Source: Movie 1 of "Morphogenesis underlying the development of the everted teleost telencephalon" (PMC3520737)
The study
The authors follow how the zebrafish telencephalon (front part of the forebrain) takes shape between 12 hours and 5 days post fertilization, using live imaging, transgenic reporter lines, antibody staining and fate mapping. Ray-finned fish have an "everted" telencephalon, unlike the "evaginated" one of other vertebrates, and how this form arises is debated.

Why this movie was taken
To watch the forebrain ventricular surface, including the anterior intraencephalic sulcus (AIS), a ventricular recess at the border of telencephalon and diencephalon. A living, anaesthetised Tg(β-actin:HRAS-EGFP)vu119 embryo, with no other treatment stated, was mounted in agarose and filmed by confocal microscopy at 28.5°C. Green shows cell outlines. The five panels, side by side, are five z-levels of the same embryo in dorsal view, most superficial at left and deepest at right; anterior is up. For such films the methods give stacks every 5 to 8 min, starting around 14 to 16 hours post fertilization and usually lasting 10 to 12 hours; exact times and scale for this movie are not given.

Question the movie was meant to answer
How does the shape of the forebrain neuroepithelium and its ventricular surface change over time, and how do the different depths compare?

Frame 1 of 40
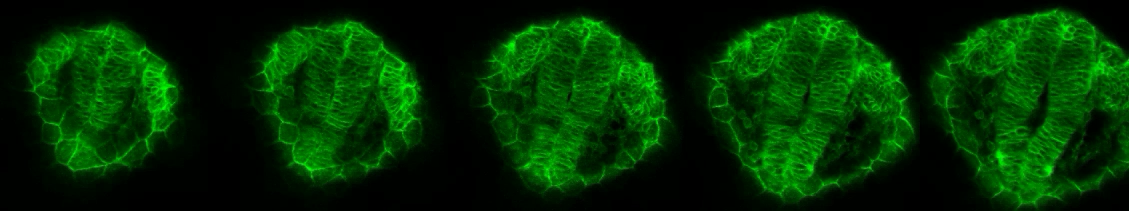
The forebrain is at the stage when its solid neural rod is starting to open into a ventricle. HRAS-EGFP sits in the plasma membrane, so every cell is outlined. The neuroepithelial cells are elongated and packed side by side across the rod, apical ends meeting at the midline and basal ends facing outward. In zebrafish generally, the brain first forms as a rod with little or no lumen. The two apical surfaces then separate and fluid inflates the space, while nuclei move to the apical side to divide.

Here the deeper levels already have a narrow midline opening, widest in the deepest panel, while the two most superficial levels show only a closed seam, so separation is further along below than near the roof. A rounded cell at the seam in the close-up is probably in mitosis.

Large, flat polygonal cells of the surface epithelium enclose the head. Compact clusters of small cells beside the anterior rod are probably olfactory placode, and the dim spaces farther back are probably fluid or loose mesenchyme.

The experiment asks how this simple slit is reshaped, particularly whether and where it widens sideways into the AIS at the telencephalon–diencephalon border. No such recess is clear yet.

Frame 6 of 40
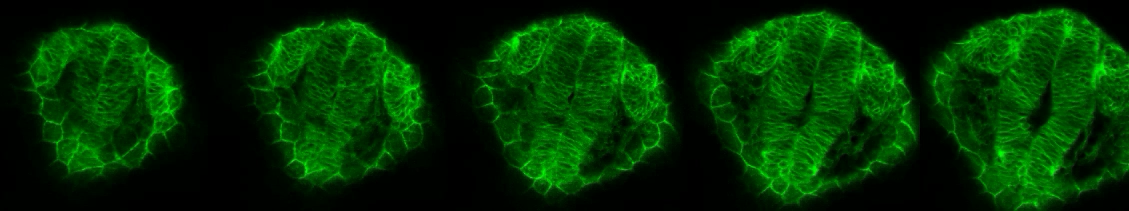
The ventricle is opening further, but unevenly along its length. At the two deepest levels the slit widens toward its posterior end and extends sideways into one wall, turning a simple slit into a lopsided wedge. Anteriorly, the two apical surfaces stay pressed together along a straight, sharp seam, and the superficial levels remain essentially closed. This could be the first sign of the AIS, though another midline recess is possible, and a slight tilt of the embryo could explain why only one side shows it. Fluid pressure and local relaxation of the wall are likely drivers, but neither is visible here.

Near the roof, the midline becomes more continuous anteriorly. Apical surfaces may be aligning there before they separate, but the next level down already showed this sharp seam at the start, so the head rising slightly through the plane would look the same. Rounded cells appear briefly at different points along the midline, consistent with apical mitoses.

In the probable olfactory placode, elongated cells now converge more clearly on a bright point at its outer edge, possibly as their ends narrow together, or because a different depth of the placode is now in view.

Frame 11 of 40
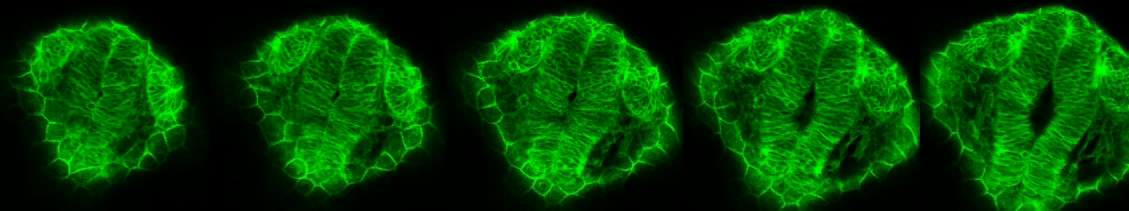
The cavity is widening at depth, while the head as a whole moves up through the imaging planes, so small gaps near the roof are not yet proof of dorsal opening. In the second level a barely visible slit in the seam enlarges a little over the first few frames and then holds its size, and a pinpoint gap appears in the most superficial level. Over the same frames the head outline grows at every level, small surface cells replace large flat ones at the back of the head, and a group of surface cells first seen at the fourth level now lies at the third. Each plane is therefore starting to sample tissue that began deeper, through growth or embryo drift.

At the deepest level the cavity changes from a posterior-heavy wedge to a broader, slightly longer diamond as its walls bow apart. At the fourth level, an anterior slit and a posterior pocket join into one lumen. Both already lay above a single cavity in the deepest level, so they are two peaks of one space. The diamond weakens the one-sided reading in my last note, though one wall remains more angled. Its position behind the closed anterior seam fits an early AIS, but paired lateral arms are not yet visible.

Beside the rod, the dim space becomes smaller and more sharply bounded in the second level, perhaps partly because another depth is now in view.

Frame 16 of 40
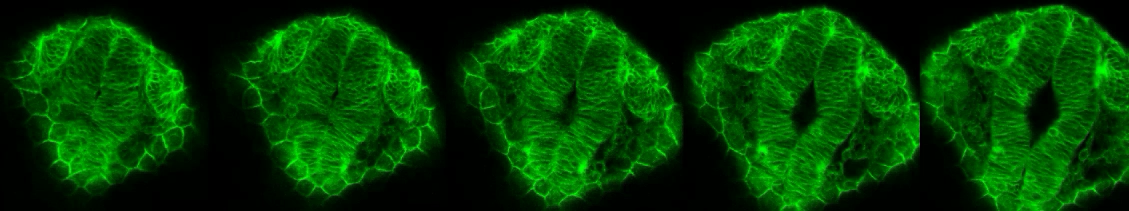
The ventricle is now reshaping mainly at depth, where both walls bend outward and the cavity becomes a broader, more symmetrical diamond, over a third wider at the deepest level than five frames ago. Its two side corners lie at similar anterior–posterior positions, so paired lateral bends are emerging, as expected for an early AIS. Around the sharper corner the neuroepithelial cells fan out, apical ends crowded at the bend and basal ends spread. Apical narrowing or basal widening could produce this hinge, with luminal fluid probably pushing the walls apart; membrane label alone cannot separate these.

In the two most superficial levels the gaps stay narrow. The head keeps rising through the planes, so these levels are probably passing through the thin upper edge of the cavity, and their steady size need not mean that opening has stopped.

At the deepest level a second, narrow slit is now clear farther back, separated from the diamond by closed seam. The apical surfaces appear separate at two sites in this plane, though the openings may connect at another depth. Cells round up at the ventricular surface beside each opening, probably entering mitosis, while the wall stays continuous.

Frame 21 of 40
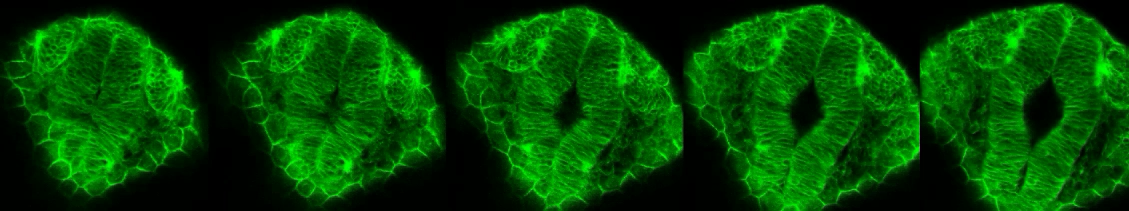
The ventricle is still widening at depth, and a small diamond now appears in the middle level. There an anterior slit and a posterior pocket join within the first few frames, and the narrow gap becomes a diamond resembling the shape the deeper levels had earlier. Upward spread of the recess would produce this, but so would the head continuing to rise through the planes, because surface cells and placode also keep arriving at shallower levels. At the two deepest levels the side corners move further apart, while the anterior seam stays closed. This strengthens the reading of an early AIS with paired lateral bends. The walls remain continuous, with elongated cells spanning them, so they are bending rather than tearing. Luminal fluid and hinge-like cell shape changes probably act together.

Nearer the roof, the gaps are still small, so the cavity narrows steeply dorsally. The posterior slit persists separately. Beside it, paired round profiles appear briefly at the ventricular surface, consistent with a cell finishing division.

Lateral to the rod, the dim space shrinks and faint membranes occupy part of it, probably mesenchyme or neighbouring tissue entering the plane. The placode's converging cells give way partly to rounded profiles, probably cells cut crosswise as a different depth of the placode comes into view.

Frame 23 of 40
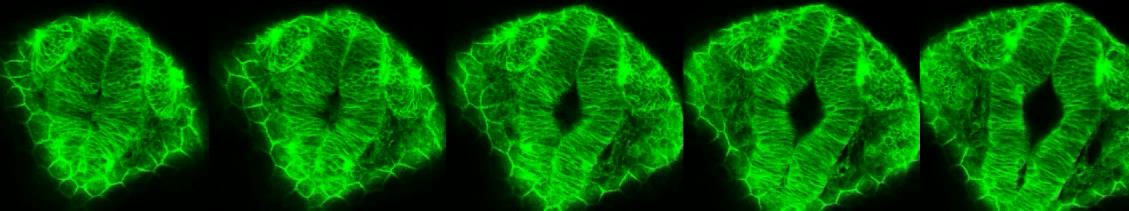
The neuroepithelium largely holds its shape over this short interval, so the recess is growing slowly rather than by sudden inflation. At the two deepest levels the diamond keeps nearly the same width and paired side corners, the middle level widens slightly, and the anterior seam stays closed. In the second level the small gap roughly doubles in area, continuing an increase that began a few frames earlier, as the slit and a dim pocket behind it both open. This may be widening that reaches further toward the roof, or the slow rise of the head bringing a broader part of the cavity into this plane. The most superficial gap remains a pinpoint.

Rounded cells appear beside the posterior slit at the deepest level and are then less distinct, consistent with further apical mitoses while the wall stays sealed.

Surface epithelial cells keep the same neighbours and nearly the same outlines over these two frames, so the covering layer is not visibly rearranging as the brain bends beneath it. HRAS-EGFP looks brighter across most tissues at once, which could reflect accumulating reporter or altered imaging settings, and is not evidence of local membrane remodelling.

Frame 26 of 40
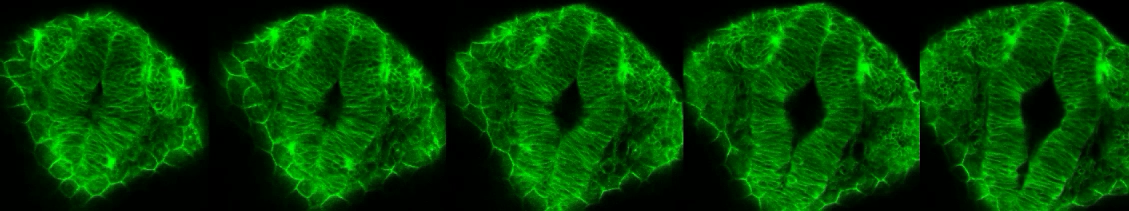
The lumen is enlarging at every level, and it now becomes obvious near the roof. At the most superficial level the pinpoint gap lengthens along the seam, mostly anteriorly, into a narrow teardrop, with a faint second pocket behind it. In the second level the slit and the pocket behind it join into one lumen with a pointed anterior end. The tapers suggest apical surfaces peeling apart along the midline, probably as luminal fluid pushes on weakening contacts. The deeper diamonds also widen, by about a tenth, so growth is not confined to the roof. The head is still rising through the planes, and surface cells, placode and lumen shift together, so much of the shallow opening may be deeper cavity entering view.

The anterior seam remains closed, and the fanned neuroepithelial cells still hold the paired bends of the presumed AIS.

One surface epithelial cell at the head margin gains bright membrane-labelled spots while its borders stay intact. These could be internalised vesicles, small surface folds, early damage, or the cell's outer face as the plane grazes it. HRAS-EGFP dims broadly, which argues against steady reporter accumulation explaining the earlier brightening.

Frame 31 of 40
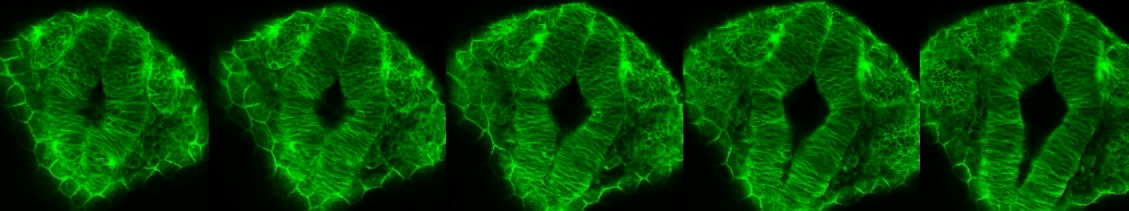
The ventricle is becoming one continuous cavity at depth. At the deepest level the posterior slit, earlier sealed off from the diamond, runs into it as a tapering tail within the first two or three frames, so the apical surfaces between the two openings are now apart in this plane. The diamond itself widens only slightly there, which suggests local separation of contacts, probably helped by fluid, rather than general inflation, though tissue rising from below could also bring in an already open stretch. In the second and middle levels the gap broadens clearly, while the anterior seam stays shut. The neuroepithelium remains continuous around the paired bends.

The spotted surface cell narrows and is lost from the head margin within a few frames, and a small, rounded, brightly outlined profile then lies nearby. Marginal surface cells are steadily replaced at each level as the head rises through the planes, so both are most simply cells leaving and entering the section. The same rise adds to the apparent dorsal opening.

In the probable olfactory placode, elongated cells again converge toward the bright outer focus, supporting my suggestion that their earlier rounded profiles were a sectioning effect.

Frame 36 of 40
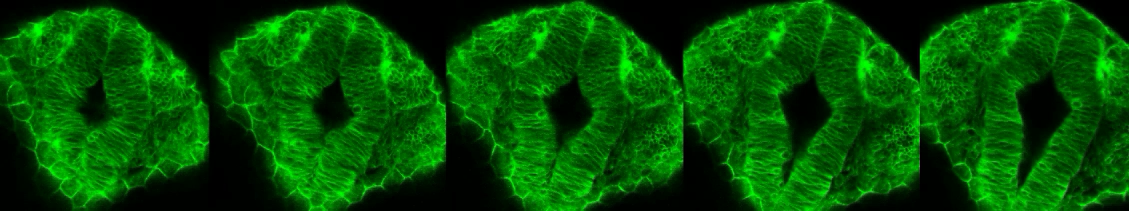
The recess is taking on its paired-corner shape in the planes closest to the roof. At the most superficial level the teardrop lumen broadens into a small diamond, and the second level gains clearer side corners, while the deeper diamonds widen only slightly. At the fourth level the posterior slit also lengthens and opens. This deep-to-shallow sequence is what an upward-extending AIS would show, but the surface cells, placode and lateral tissues climb the planes at a similar pace, so the rising head accounts for much of it. Cells round up at the ventricular surface, including at a side corner, probably for mitosis, without breaking the wall.

Lateral to the rod, a honeycomb of small, tightly packed cells reaches shallower levels, and a first ring becomes a cluster in the most superficial one. This coherent epithelium is probably the eye primordium coming into view as the head rises, perhaps also expanding, which fits the shrinking dim space better than the mesenchyme I suggested.

The small, brightly outlined surface cell shrinks and is lost at the head margin. Extrusion cannot be excluded, but its neighbours leave the plane in the same way, so it has probably just moved out of the section.

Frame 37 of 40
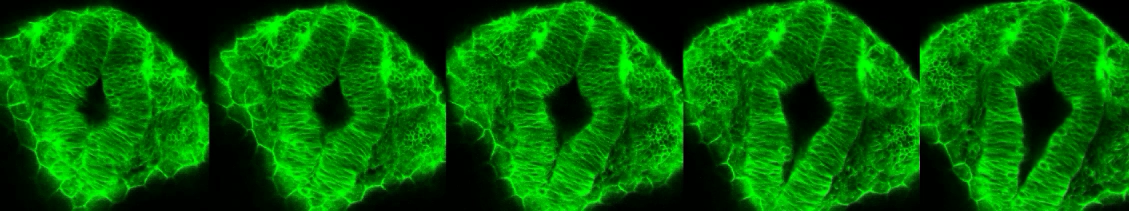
The forebrain holds its shape over this single interval, which suggests the recess is kept open by a stable, continuous wall and not by sudden swelling. The lumen keeps nearly the same width and paired side corners at every level, and the anterior seam stays closed. At the second level, neuroepithelial cells still span the wall from basal side to lumen and lie nearly parallel along the straight stretch between bends, so the presumed AIS is not visibly bending further there.

Behind that lumen, the dark line between the two apical surfaces is slightly clearer. This may be early separation following the deeper posterior slit, but it is too small a change to count as opening.

The surface epithelial cells keep their neighbours and junctions over this one step, so the covering layer shows no sign of losing cells. HRAS-EGFP brightens across all tissues together, as it did before, which points to signal or imaging variation and not a local membrane response.

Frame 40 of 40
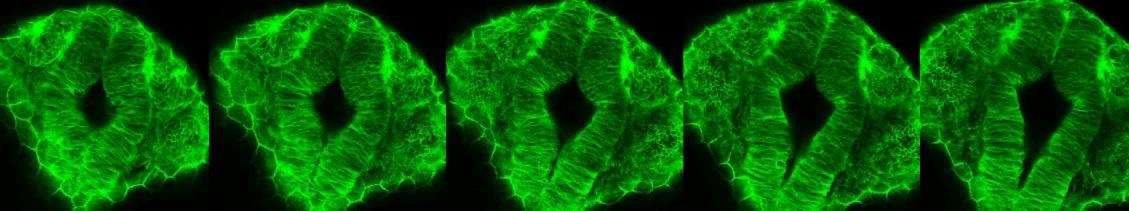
The forebrain wall is dividing without losing its shape, and the film ends with the deepest part of the recess at a steady width. There the side corners no longer move apart, whereas the lumen still grows a little in the upper levels, by about a tenth to a fifth in area over three frames. The anterior seam stays closed. Rounded cells appear at the ventricular surface, one at a side corner and others beside the tapering posterior slit, where a single rounded cell is followed by a pair in the next frame, consistent with a completed division. The wall around them stays continuous.

Lateral to the brain, the honeycomb in the most superficial level gains more cell outlines. This fits an eye primordium that enters the plane as the head rises, with or without expansion beneath the surface epithelium.

Over the whole movie, the slit became a diamond with paired lateral corners, first in the deep planes and later near the roof. That fits early AIS formation. The widening at depth is large, but the upward order is partly the head's own rise through the planes, since the same surface cells climb about one level every nine frames. Fluid pressure and cell shape change remain likely drivers, but membrane label alone cannot separate them.

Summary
The neuroepithelium is a sheet of elongated cells, joined apically at the midline, that opens into a ventricle by separating its apical surfaces and bending its walls. Exact times are not given; at one stack per frame every 5 to 8 min, 40 frames would cover about 3 to 5 h. At frame 1 the lumen is a narrow slit at the deeper levels and a closed seam near the roof. By frame 16 the deep slit is a diamond with paired lateral corners, around which cells fan out. The middle level shows a diamond by frames 17–21, the second a joined lumen from frame 24, and the most superficial a small diamond by frame 36. At the deepest level the lumen becomes nearly four times wider, fastest before about frame 21 and levelling off after frame 36; a separate posterior slit joins it at frames 26–28. The anterior seam stays closed. Meanwhile the whole head rises through the planes: the same surface cells pass from the fourth level to the first, about one level every nine frames. Rounded, probably mitotic cells appear apically while the wall stays continuous. Fluid pressure and cell shape change are likely drivers, but neither was measured.

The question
Partly answered. The forebrain ventricular surface changes from a near-straight midline seam to a diamond-shaped recess, and its walls bend outward without losing continuity. In fixed planes the depths differ mainly in timing, deep first. However, surface cells, placode and lumen all reach shallower levels with a similar lag, so much of this upward spread is tissue rising, by growth or embryo drift. When planes are matched for that rise, the lumen still widens, but only about 1.3- to 1.7-fold in three comparisons spanning 18 to 36 frames. The wide lumen behind a closed anterior seam fits the AIS, described at later stages as a dorsal enlargement of the lumen between telencephalon and diencephalon (PMC5390081). No marker identifies that border here, and scale and z-spacing are missing.

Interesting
1. In each shallower plane the lumen first appears as two gaps, a seam slit and a posterior pocket, which later join (fourth level by about frame 10, middle 17, second 24, first about 30). At frame 6 both gaps in the fourth level lie above one cavity in the fifth, so they are probably two peaks of one space and not independent openings. I am fairly confident of this; the far posterior slit at the deepest level may be different. Image ZO-1 and N-cadherin live in full stacks, and block fluid inflation with ouabain.

2. The probable olfactory placode has two bright membrane foci: one at its outer edge, where elongated cells converge, and one against the brain wall. The outer focus could be a rosette, which other work places dorso-laterally in the placode (PMC11666240). The inner one could be axon tips, which in zebrafish stay attached to the brain wall while cell bodies move away (PMC5561127), or simply crowded membranes. Confidence is low to moderate. Combine a neurog1 reporter with apical and axonal markers.

3. The rise of the head is itself unexplained: it could be brain growth lifting the roof or the embryo shifting in agarose. It also makes extrusion of the spotted surface cell (frames 25–36) unlikely, because marginal cells leave each plane throughout. Confidence in the rise is high, in its cause low. Image deeper stacks with a fixed landmark such as the yolk or notochord, and measure the lumen relative to tissue.

